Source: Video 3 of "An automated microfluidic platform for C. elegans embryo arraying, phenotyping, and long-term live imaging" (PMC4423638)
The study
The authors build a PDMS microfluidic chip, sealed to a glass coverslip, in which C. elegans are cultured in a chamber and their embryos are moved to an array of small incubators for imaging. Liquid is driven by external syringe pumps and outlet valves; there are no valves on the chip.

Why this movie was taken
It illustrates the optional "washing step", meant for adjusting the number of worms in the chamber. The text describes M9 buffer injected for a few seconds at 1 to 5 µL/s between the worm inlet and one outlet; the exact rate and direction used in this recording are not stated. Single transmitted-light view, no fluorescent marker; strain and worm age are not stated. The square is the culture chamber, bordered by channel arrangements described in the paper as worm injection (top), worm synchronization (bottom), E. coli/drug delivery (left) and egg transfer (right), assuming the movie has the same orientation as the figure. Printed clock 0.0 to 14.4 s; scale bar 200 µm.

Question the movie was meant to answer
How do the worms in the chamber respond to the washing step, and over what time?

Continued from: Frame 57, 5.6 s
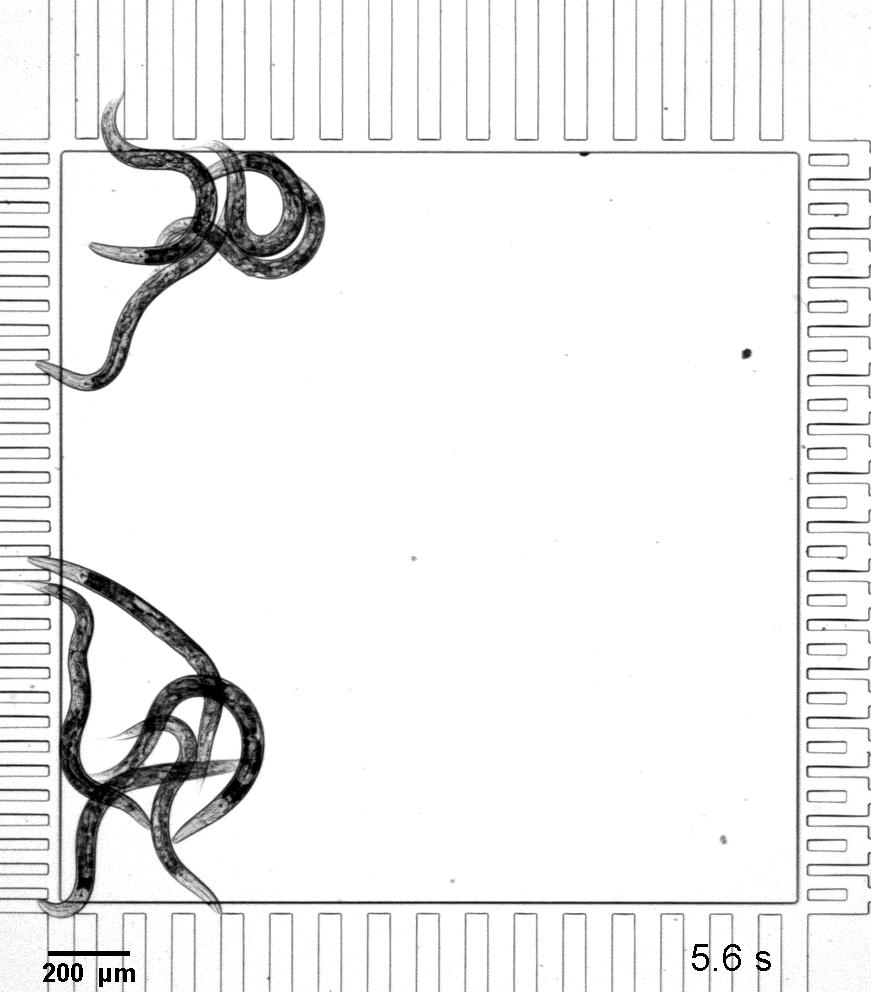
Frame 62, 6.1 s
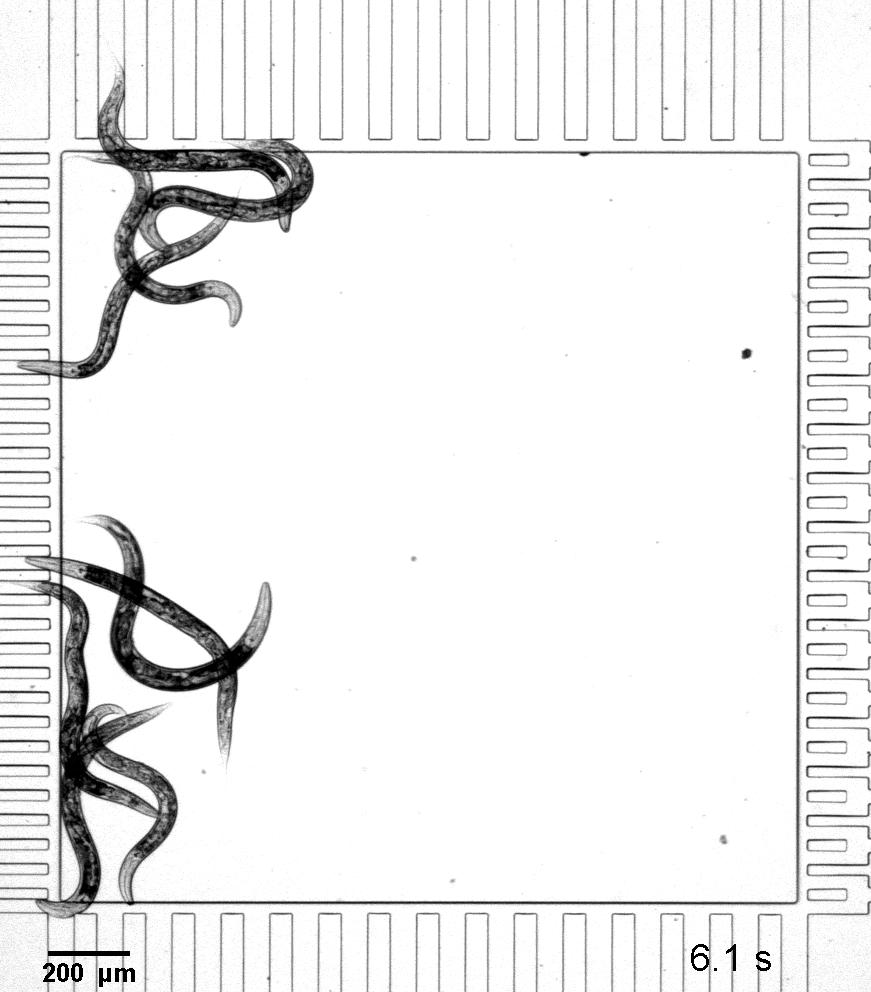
The worms now move mainly by their own bending, with no shared drift. The released bottom-wall worm has probably switched to backward swimming. Its horseshoe bend shifts toward the head and disappears there by 6.0 s, while an opposite bend spreads forward from mid-body and a new one appears near the tail. Meanwhile it slides about 0.2 mm tail-first past the worm it crosses. In *C. elegans*, reversals use such headward waves, driven by the AVA command interneurons and A-type motor neurons. Contact in the crowd could have triggered this one, though local flow may also help pull the tail.

The upper nested loops unwind within about 0.3 s and the bodies then refold, so they were transient bends rather than sustained coils; overlap obscures which worm makes each stroke. The tail-held corner worm keeps its grip with its body now along the worm-injection wall. The S-shaped worm pushes its head about 50 µm deeper into its gap, and a lower worm's head swings toward the corner. Each responds differently.

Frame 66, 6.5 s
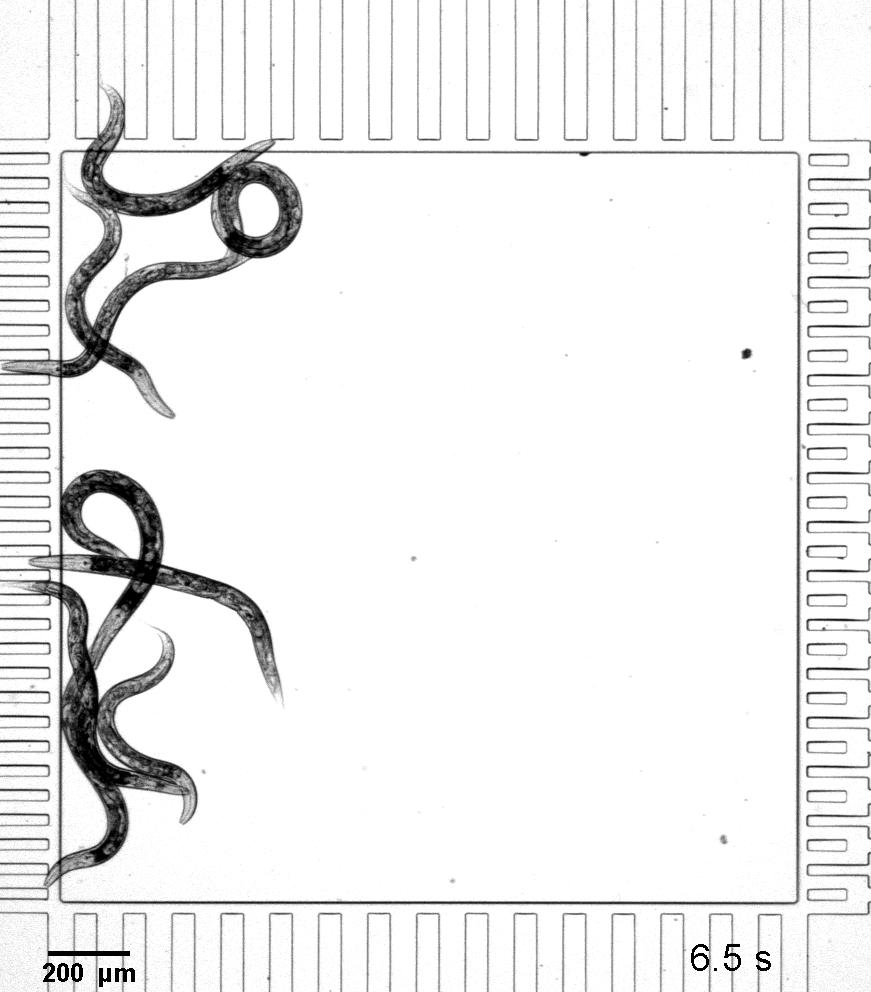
Active bending still dominates, and the reversal suggested earlier now has stronger support. The released bottom-wall worm slides roughly 0.4 mm tail-first past its crossing neighbour in about 0.4 s. Its mid-body bend runs toward the head and fades while the bend near the tail deepens into a loop. The tail curls round and points back inward, away from the side wall, so steady drag toward that wall cannot explain the whole movement. The head meanwhile sweeps from the open chamber toward the wall, so the worm also re-orients.

A second worm, low in the group, backs about 0.2 mm from the bottom wall as its bends shift headward along its body. It may also be reversing, perhaps after contact, though local flow could assist.

Held worms keep their grips: the tail-held corner worm straightens its front half, and the S-shaped worm noses about 40 µm deeper. Beside them another worm closes into a tight ring, too recently to tell a swimming bend from a sustained coil. Responses remain individual.

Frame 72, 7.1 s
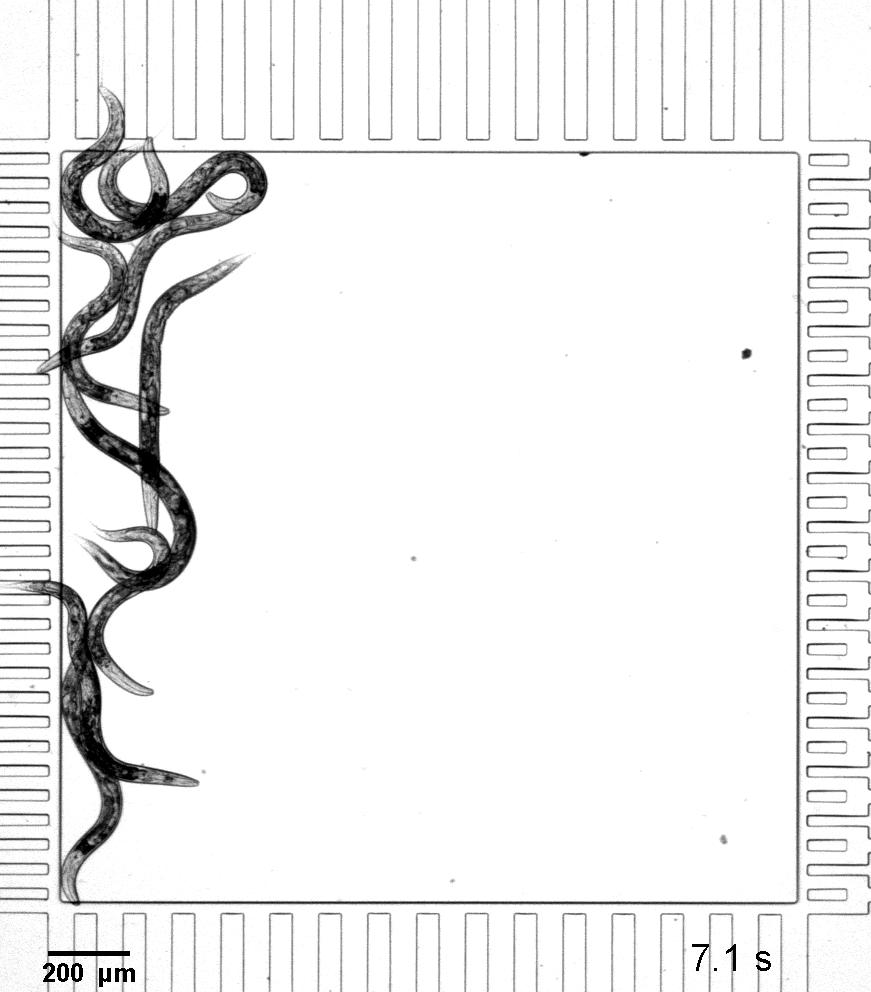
The released bottom-wall worm keeps backing up, and its loop now shows how a reversal can re-orient it. The tail slides inward beneath its crossing neighbour and hooks back toward the side wall. The loop shifts headward; by 6.9 s the clear, blunt head has swung outward into the chamber, and by 7.1 s it has come round to the wall. The head now faces the worm-injection side, roughly opposite to before, as expected if body-wall muscle contracts in a headward wave. A body pulled tail-first around its neighbour would show a similar shift, so drag may contribute.

The crossing neighbour loses its head-hold around 6.8 s, and its tail sweeps about 1 mm toward the worm-injection side. Its fairly straight body suggests that the unwinding worm or local flow pushed it. The low worm also continues tail-first, 0.3 to 0.4 mm. Because all three shift that way, a local current may help, but the lowest worms barely move.

The S-shaped worm pulls its head back about 80 µm, losing its recent advance. Above it, the tight ring shrinks to a smaller hook, more like a travelling bend than a sustained coil, though overlap obscures the ends.

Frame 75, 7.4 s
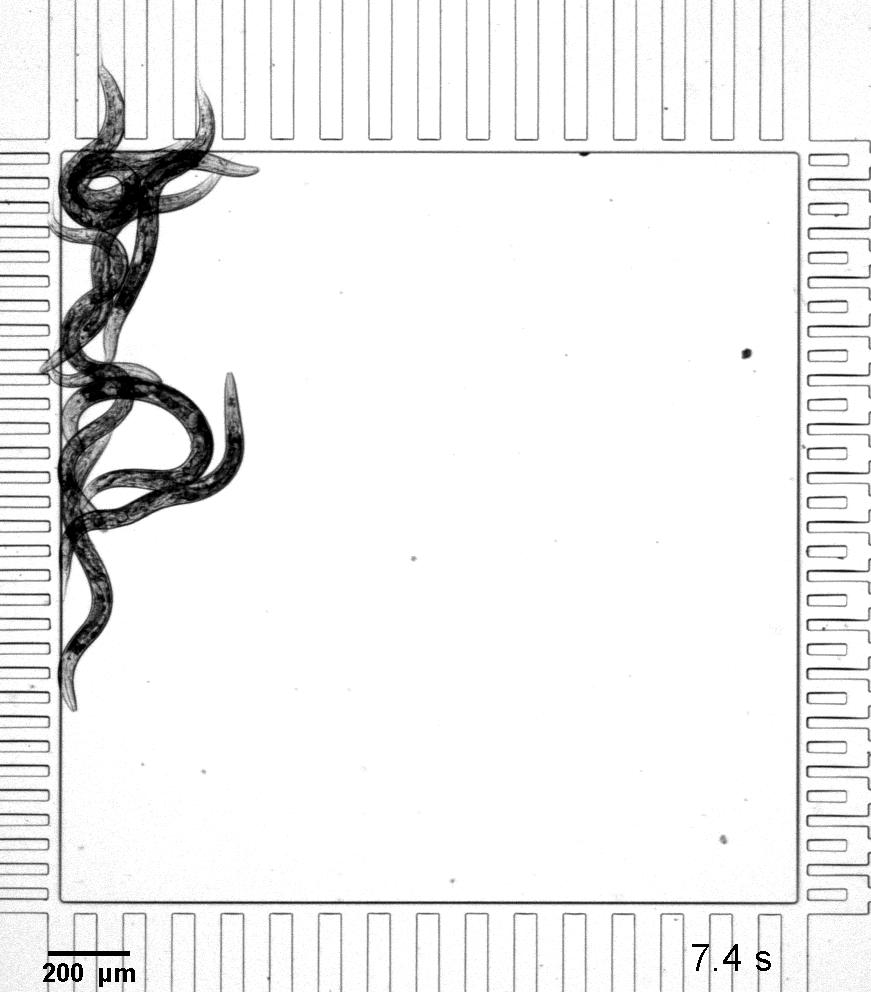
The M9 current appears to strengthen again, now driving worms along the side wall toward the worm-injection side. The lower group barely moves until 7.2 s, then shifts together. The lowest worm, previously held at the corner, is carried tail-first about 0.45 mm in 0.2 s (over 2 mm/s) with little change in its S-shaped posture. Drag, rather than swimming, best explains this, and probably also aided the smaller tail-first shifts seen earlier.

Its neighbour initially stays anchored, pivoting about its tail in a side gap until the tail slips free by 7.4 s. Its head sweeps about 1 mm around, mostly in the last 0.1 s, far faster than its earlier strokes.

The upper cluster compresses into the corner. The corner worm's tail goes about 80 µm deeper between the worm-injection posts, and a second tail enters nearby, suggesting outflow there. A worm lodged in a side gap hardly moves, so anchoring still resists drag. The previously reversing worm deepens its arch; muscle, flow and crowding could all contribute.

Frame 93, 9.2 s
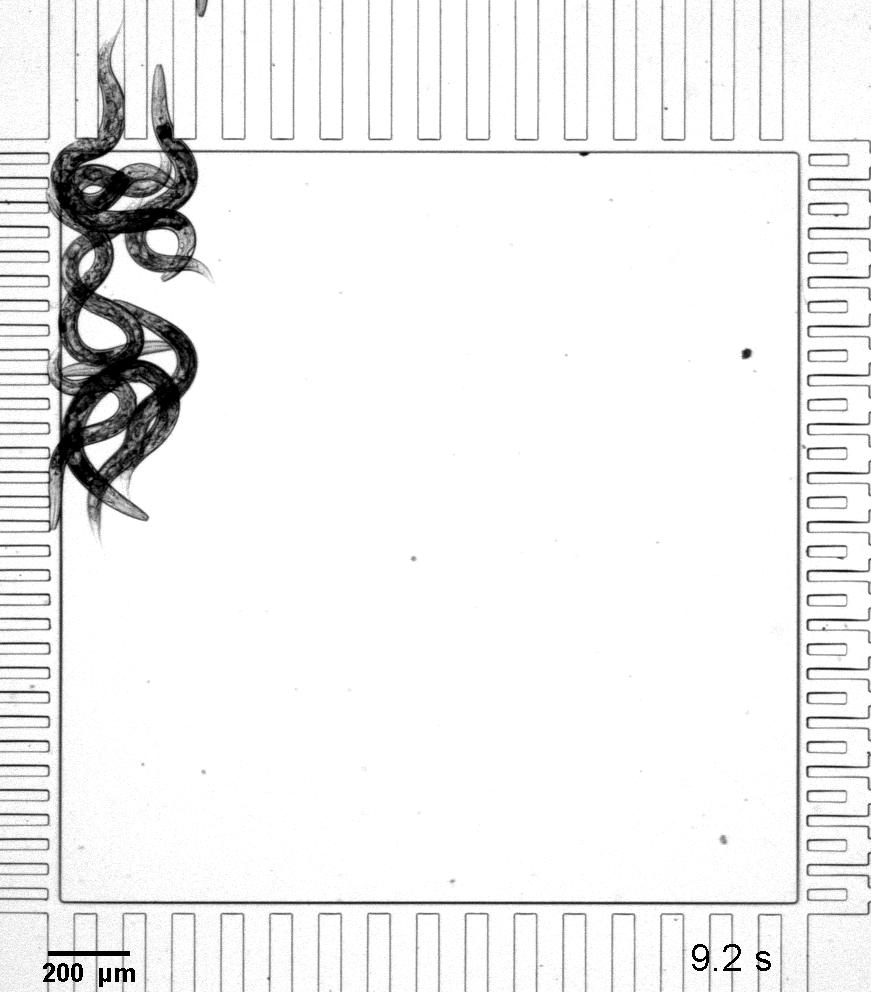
The washing step now achieves its purpose: the M9 current, leaving through the worm-injection side, appears to remove the first worm. The worm whose tail had entered between the posts is drawn in after 8.0 s, passes tail-first with its body held straight by the narrow gap, and by 9.2 s only its blunt head remains in view. A tapering tail probably leads easily, while the wider midbody slows passage. This strengthens the outflow suggested earlier.

Drag also packs the lower group, mostly between 7.7 and 8.3 s, as the lowest worm is pulled up the side wall. From 8.3 to 8.9 s, most worms scarcely change posture, longer than half a typical swimming stroke. Pressure from flow and tangled neighbours may block bending, although the worms could be pausing. Then a hairpin-shaped worm near the wall refolds; probably the same animal puts its head into the neighbouring gap. The corner worm's tail remains held, so entering a gap does not guarantee removal.

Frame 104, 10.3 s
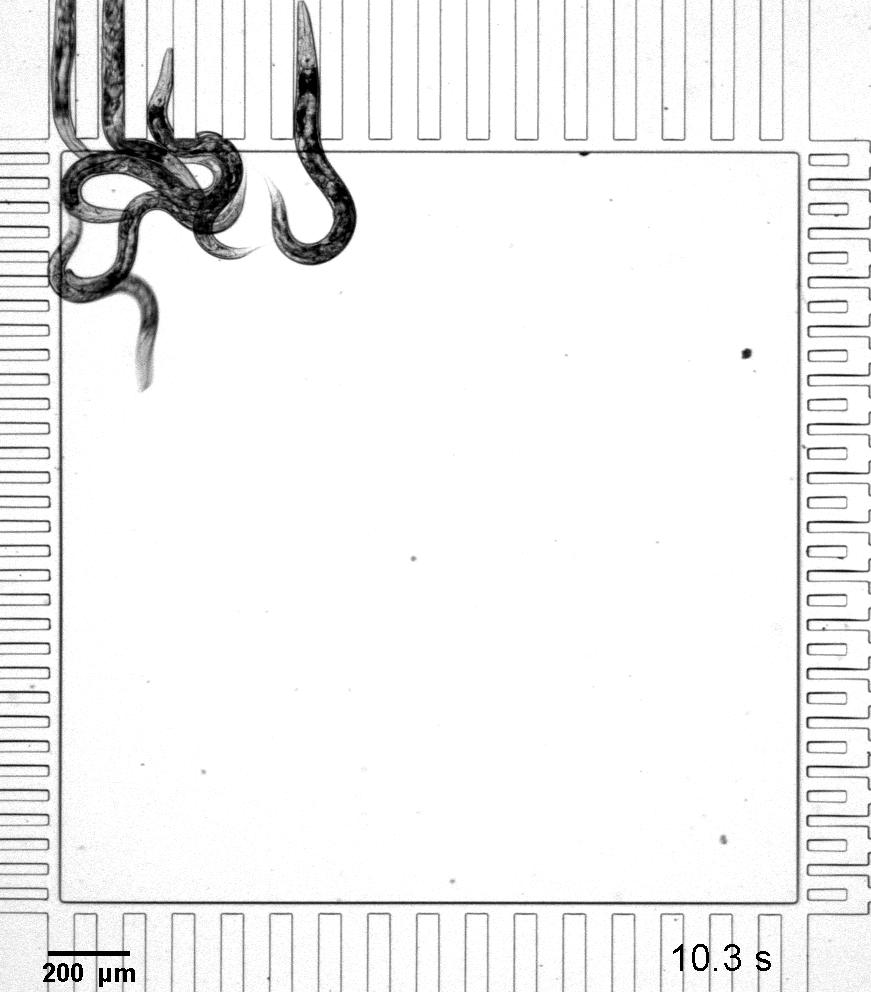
The washing step is now clearing worms in bursts, with posture and contact deciding which ones go. As the tangle opens around 9.4 s, one animal's tail whips into open fluid. By 9.5 s a worm, probably this one, lies tail-first between the worm-injection posts, and only its head remains in view at 9.8 s, apparently the second removal. Another enters head-first but stays hooked, its tail bent back in the chamber through 10.3 s; that bend may resist drag passively or be held by muscle.

A worm near the cluster loses its head-hold around 9.8 s and apparently regains it by 9.9 s. The others then change little until 10.2 s, after which drag overcomes several holds within about 0.1 s. The corner worm, long held by its tail, is drawn in until its broad midbody fills the gap, and a neighbour slides in tail-first nearly to its head. The lowest worm comes off the side wall and is pulled toward the outflow, its head trailing. Several of these worms travel tail-first, probably as passive cargo, though reversal could contribute.

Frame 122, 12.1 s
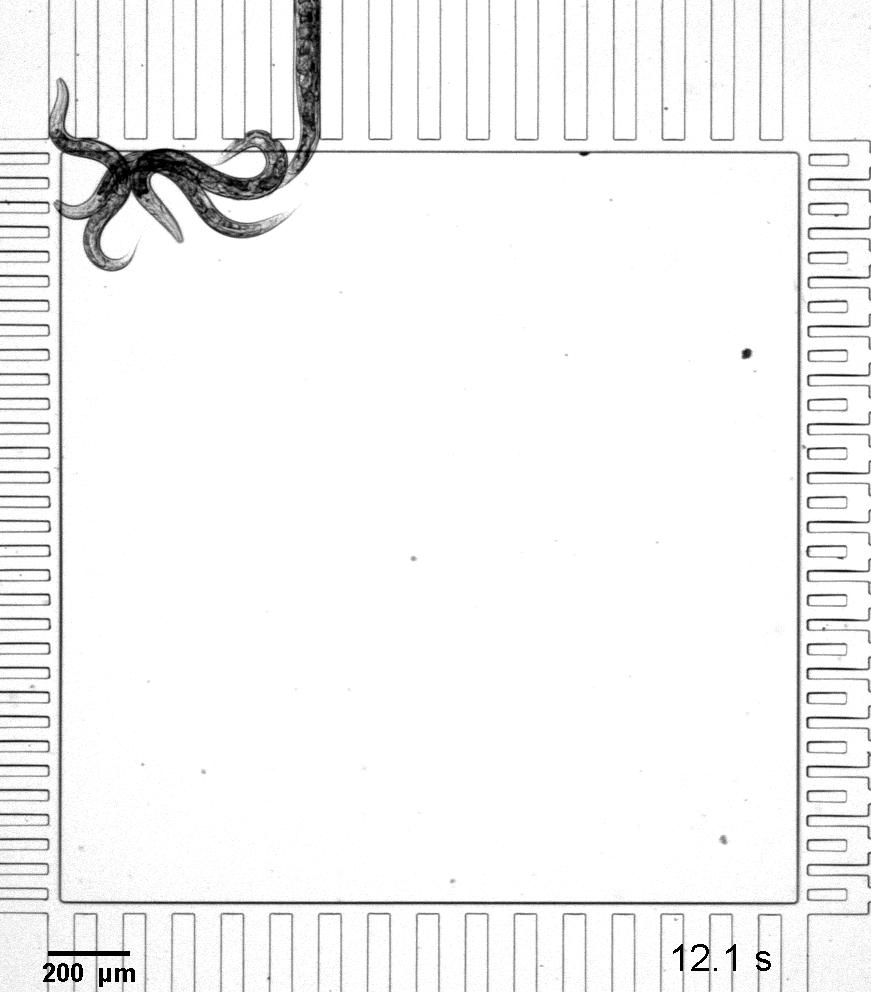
The M9 current clears more worms in another burst, then seems to ease. Of about seven still present at 10.3 s, only four remain at least partly in view. The corner worm's neighbour disappears first, by 10.4 s, while the corner worm slides out more slowly, its head trailing until about 10.9 s; both are carried tail-first, probably by drag. Worms can also be drawn in folded. At 10.9 s one leaves its hold in the side slits and doubles over into the corner gap, and at 11.2 s another enters a gap as a tight hairpin; by 11.5 s a tapering end, probably its own, is leaving there. The flexible, pressurised body evidently lets drag fold it into a narrow opening.

The hooked worm first slips back about 0.1 mm, then straightens its hook and slides in head-first between 10.9 and 11.5 s, so removal needs no particular orientation. It then advances slowly.

Meanwhile the head in the corner gap draws back at least 0.1 mm and a neighbouring loop opens as its tail swings free. Weaker outflow, muscle activity and tangling could each contribute, so a coordinated escape remains unproven.

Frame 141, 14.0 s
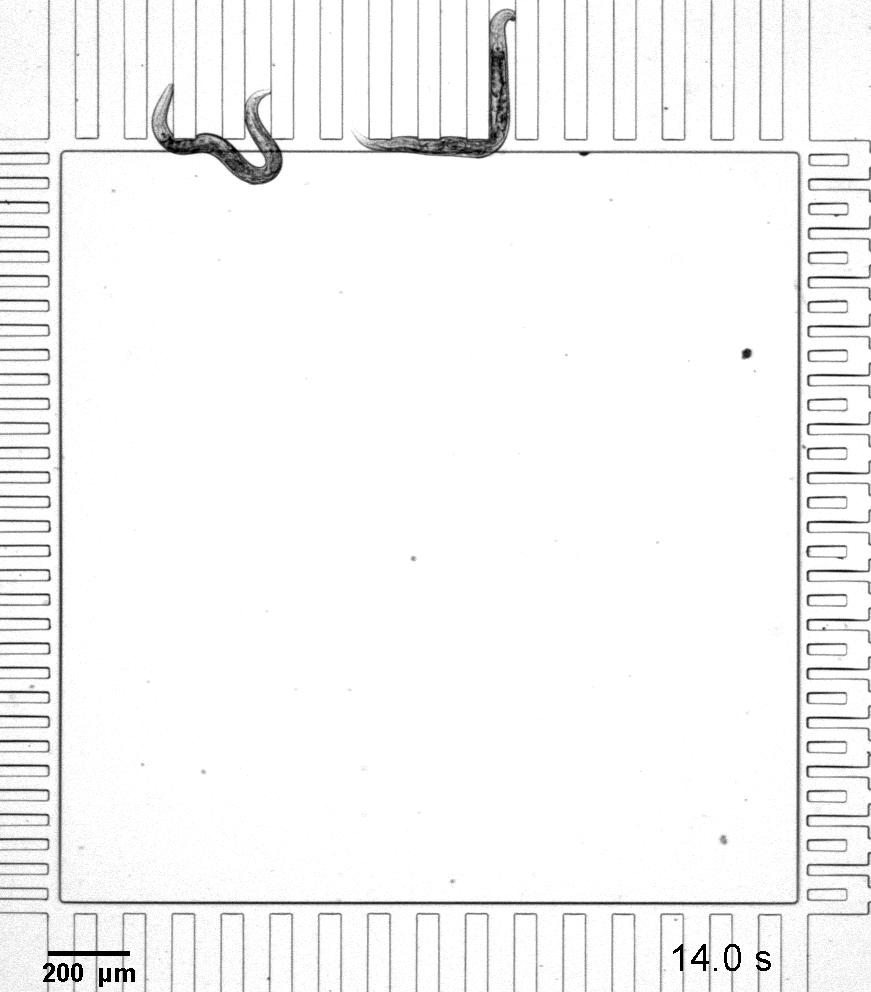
The renewed M9 current breaks up the tangle and carries off two more worms, leaving two of the original nine. Between 12.1 and 12.4 s the cluster slides out of its corner along the worm-injection wall, so the earlier easing was only a pause. The formerly hooked worm leaves head-first, its tail last visible near 12.8 s. Another goes tail-first, but its trailing head stalls at the gap until about 13.5 s and is last seen at 13.7 s.

The last two worms resist by straddling the posts. With both ends in different gaps, drag probably pulls them against each other while the body braces across the wall. One scarcely shifts from 13.0 s as its tail curls into a second gap. The other, held by its tail, swings its free head round and into a gap by 13.7 s. By 14.0 s its head is about 0.3 mm inside and its tail has come free, so the head end won. Muscle probably steered the sweep, though drag may have finished it.

